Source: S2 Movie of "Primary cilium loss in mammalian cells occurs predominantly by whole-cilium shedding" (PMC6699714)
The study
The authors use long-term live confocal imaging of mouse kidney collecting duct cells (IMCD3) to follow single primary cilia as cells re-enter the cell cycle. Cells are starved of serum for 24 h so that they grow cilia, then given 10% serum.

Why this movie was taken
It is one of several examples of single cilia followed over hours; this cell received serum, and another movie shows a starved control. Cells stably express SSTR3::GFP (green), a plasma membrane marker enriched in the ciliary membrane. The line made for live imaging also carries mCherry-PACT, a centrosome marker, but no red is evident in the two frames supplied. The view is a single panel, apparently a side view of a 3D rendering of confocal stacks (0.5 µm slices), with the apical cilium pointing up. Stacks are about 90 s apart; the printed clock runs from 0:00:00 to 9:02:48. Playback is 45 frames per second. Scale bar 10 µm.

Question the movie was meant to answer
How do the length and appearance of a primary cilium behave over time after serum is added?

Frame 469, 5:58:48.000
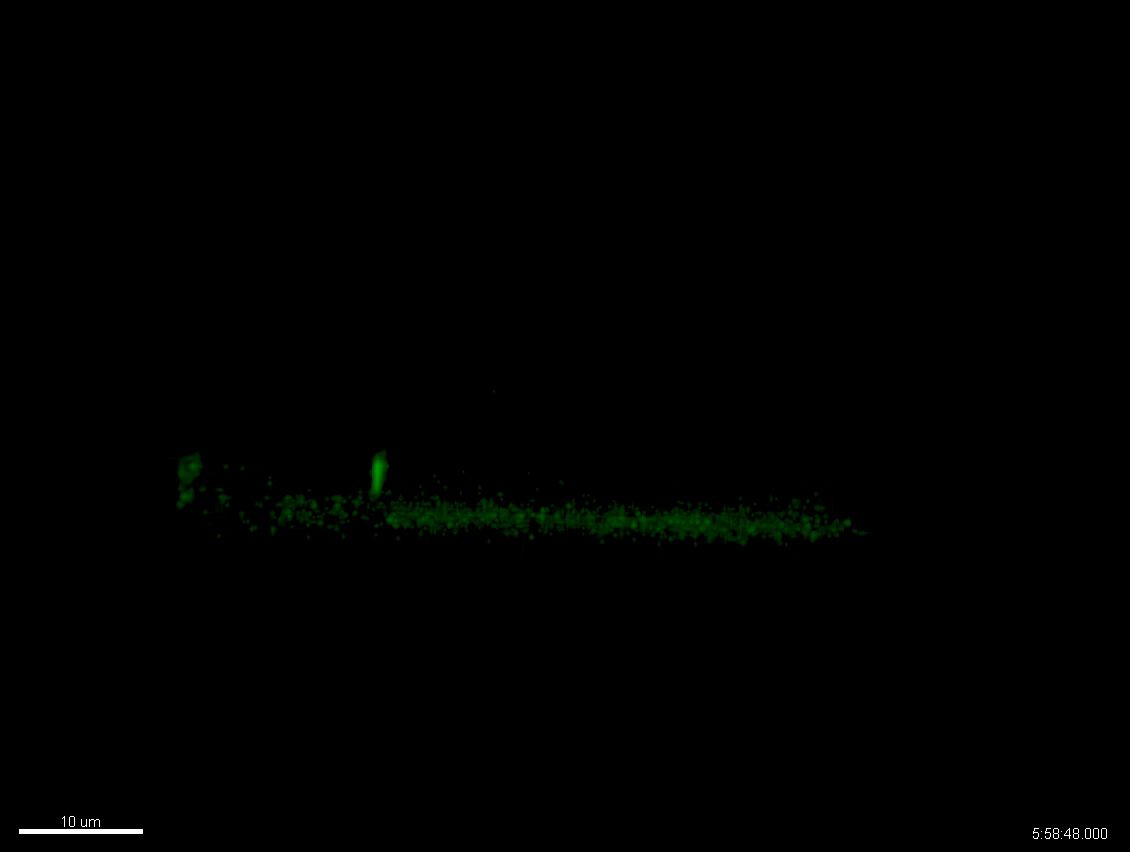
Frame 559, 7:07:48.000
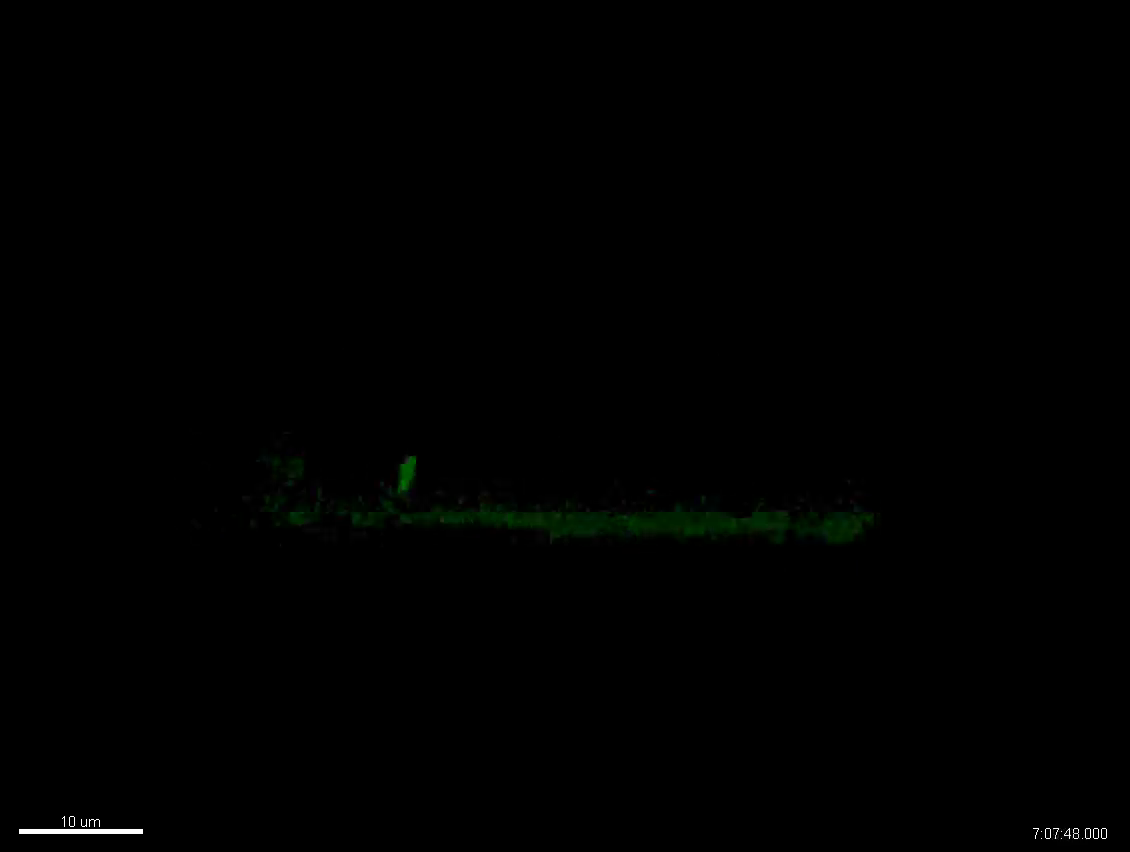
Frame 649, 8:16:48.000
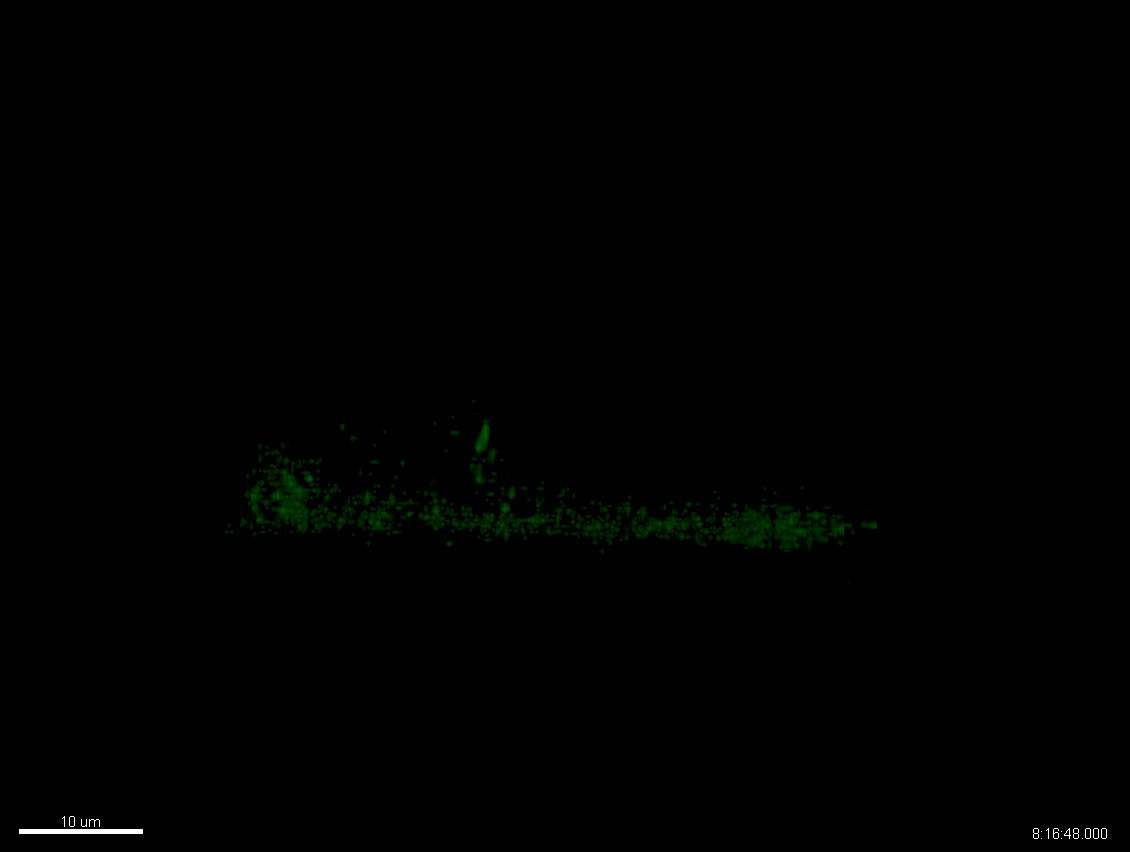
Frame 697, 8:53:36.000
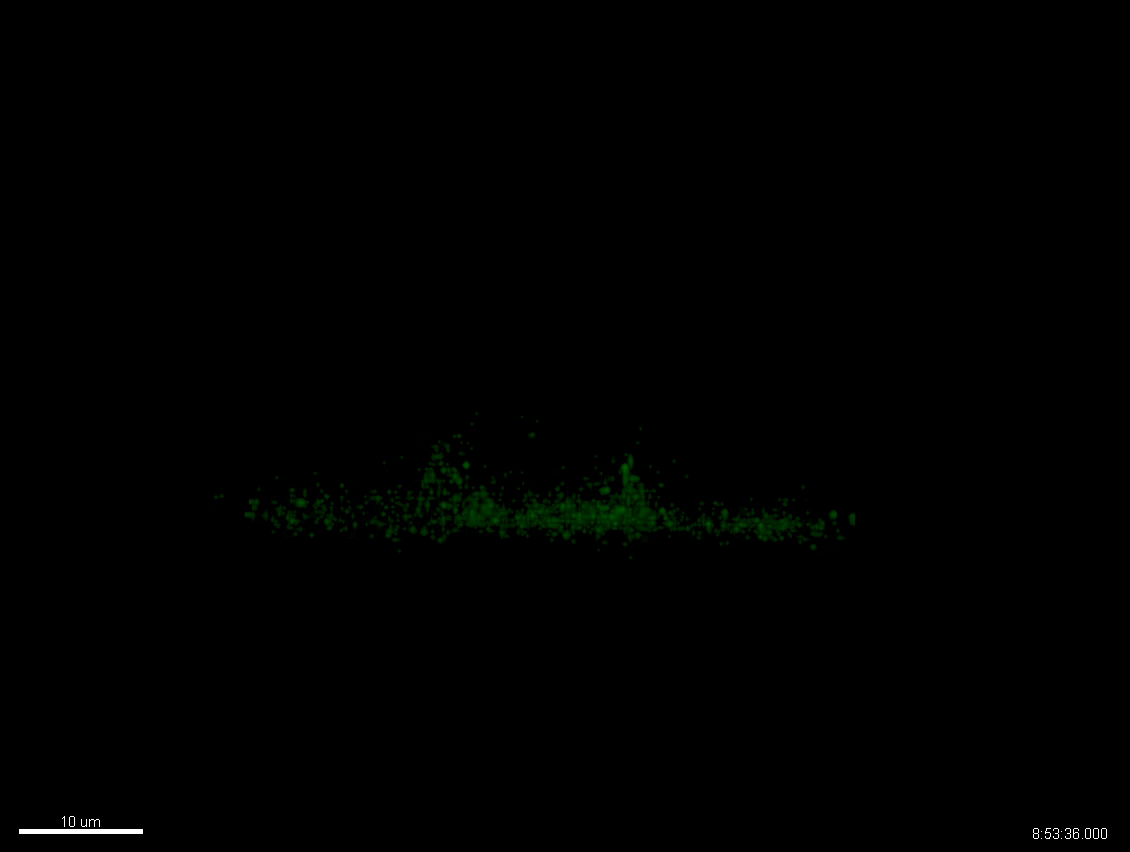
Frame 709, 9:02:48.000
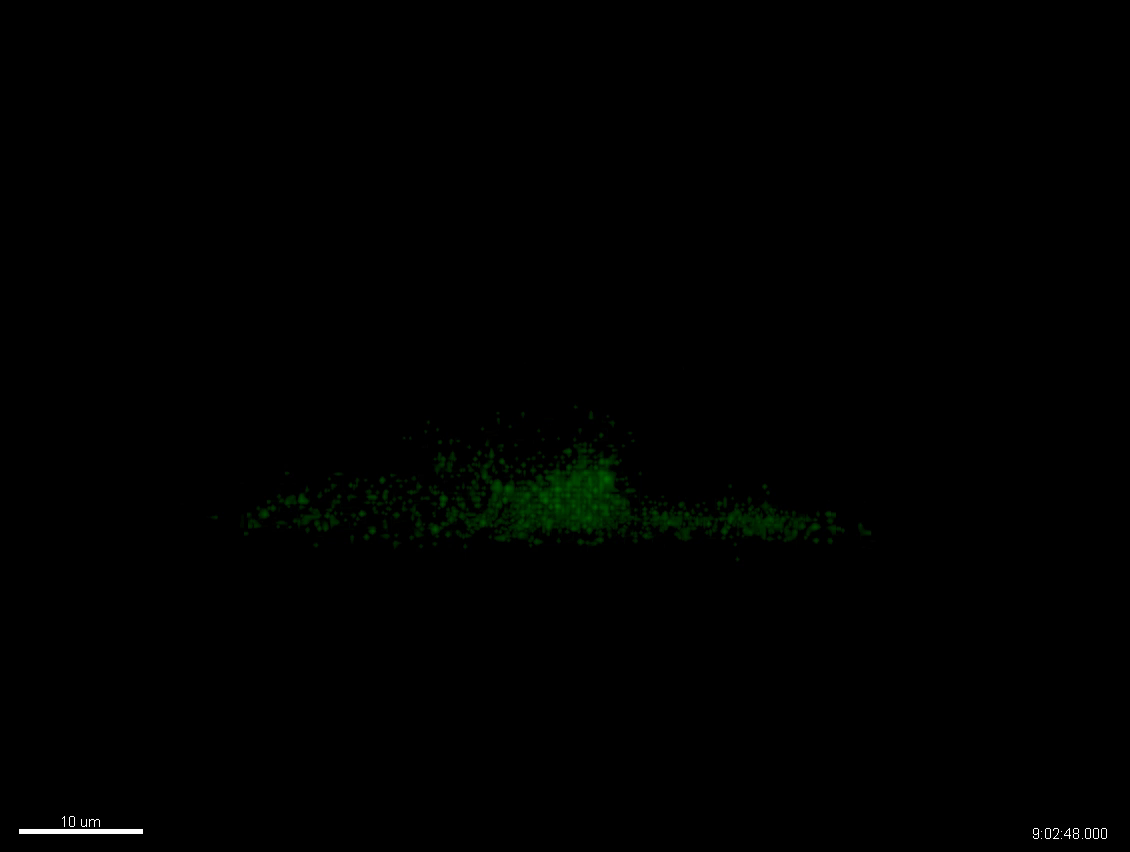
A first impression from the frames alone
The last piece of cilium stands far above a dark gap and fades nearly in place over about ten minutes. Frames: at frame 688 a piece about 2 µm long sits roughly 10 µm above the layer, almost directly over a low mound, with little reporter between. The notes record it shrinking to a speck and vanishing by 8:53 while moving with the mounds. Inference: this fits neither clean severing, where a free piece should leave between stacks, nor simple shortening of a shaft standing on visible membrane. It could be final resorption on the dim roof of a rounded cell, loss of membrane from a tethered piece, or a severed tip held by a thin membrane strand. A tethered, dwindling piece would be an intermediate between resorption and shedding. Exit from the imaged depth is the main ordinary alternative.

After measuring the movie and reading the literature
Last cilium piece probably rides a rounding cell
In one movie, the last piece of a cilium stands far above the bright cell layer, probably because it sits on a barely visible cell roof; when it disappears the cell seems to be rounding up and a bright spot appears on the mound below, so whether the piece faded, broke off or came down is not settled.

First, what could not be shown. The roof is not visible under the piece in 683-695, no centrosome is visible at its base, there is no DNA marker, and depth clipping cannot be judged from a side view. Everything below concerns one cilium.

The last visible part of this cilium does stand high above the bright cell layer. In seven kept stacks (683-695) its lower end lies 8.3-8.6 um up, with little reporter beneath. The picture of a piece fading nearly in place over a dark gap needs three corrections.

First, the gap has a history. The base was 2-3 um above the layer hours earlier in many frames and about 5.5 um above it in frames 621-681, with a dim cap under it until about 681. In 2 of 4 other movies, cilia with a red centrosome at their base also stand above the lower layer across a dark space, up to about 5 um. A dark gap alone therefore does not show detachment, though this one is taller than any of those.

Second, the piece travels: about 9 um right in under ten minutes, along with the mounds, then 5 um back. Brightness halves between 679 and 685, then is roughly flat through 691. The one clear release, in S5, becomes a string and is gone within about two stacks; this piece stays for seven. Against attachment, most steps after 683 reach or exceed the earlier 95th percentile, and the last two (3.5 and 5.1 um) exceed the earlier maximum of 2.0. Release at the end is possible.

Third, loss coincides with a change in the cell. The mound brightens and grows, which suggests rounding. At 697 a compact spot appears 4 um above the layer and stays in 7 of 7 stacks. It is the only off-cilium spot linked over more than three of 125 stacks, by thresholds set after it was seen. At 699 it is well brighter than the late piece, so a membrane fold is more likely than a lowered cilium.

My commitment: an attached short cilium on a dim roof, about 55%; a severed but tethered tip, 28%; fading by resorption, 12%; exit from the volume, 5%, with the top excluded.

The paper shows this cilium in Fig 2A.2 and S2 Fig, including the raised piece at 8:00 and a spot at 8:53:30, and plots it as Gradual loss. The passages read do not discuss height, rounding or the spot. Cilia lasting to late G2 are known. The finding is mostly ordinary geometry; what remains open is whether the scored loss time marks loss.

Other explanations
1. Severed or decapitated tip held by a thin strand from about 683, then let go at 693-697 (about 28%). For: brightness halves between 679 and 685, the cap is left behind, steps grow. Against: no strand is resolved and no axoneme marker exists; an attached cilium that moves during a scan might also look beaded (inference from the paper's note on its shed cilium).
2. Terminal resorption to nothing, as the authors class it (about 12%). For: length falls over hours. Against: brightness is roughly flat in 685-691, then the piece is lost within one or two stacks.
3. Exit from the imaged volume (about 5%). The top is excluded; depth is not testable.
4. Display threshold or compression as the sole cause: rejected. Smoothed and sharp frames alternate every 12 frames and alter single-frame brightness, but the piece and its height appear in both kinds.
For the spot: a fold, ruffle or vesicle cluster in the rounding cell is more likely (about 60%) than the lowered cilium. It comes with a general rise in mound signal, and its excess at 699 (16.4k) is well above the late piece (9.0-9.5k), which simple identity does not predict.

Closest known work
Nearest: PMC6699714 (source, opened) plots this same cilium as Gradual resorption; height, cell rounding and the spot are not discussed in what was read. PMC6251972 (opened): cilia in NIH 3T3 persist into late G2 and are lost just before mitosis; similar timing idea, but no roof height or remnant settling on a rounding cell in the passages read. PMC12324684 (opened): same reporter and cell type, gradual, instant and combined loss and fragment shedding imaged every 4 min; no lasting high remnant in the passages read. PMC6219037 (opened): glioma cilia release tip fragments, with one cell appearing to round up and divide afterwards; fragments float away or break up. Left as new: only the timing, in one cell, of loss of the high piece with a lasting spot on the mound.

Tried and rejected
Searching red for a basal body under the piece: only noise and bleed-through, so attachment cannot be proved. The first tracker merged the piece with the layer in many frames and was replaced by an anchored one, which still fails in a few frames (433, 445, 577). The height of dim signal was too noisy to follow the roof (2.1-6.9 um before loss). Steady fading over ten minutes was rejected. Chance overlap with a drifting speck: 3 high specks in 125 stacks, so unlikely for the whole run, although 695 alone could be one. Only every second movie frame was available. Not run: a roof-detection test with matched numbers of earlier stacks, and a brightness-matched test of spot identity.

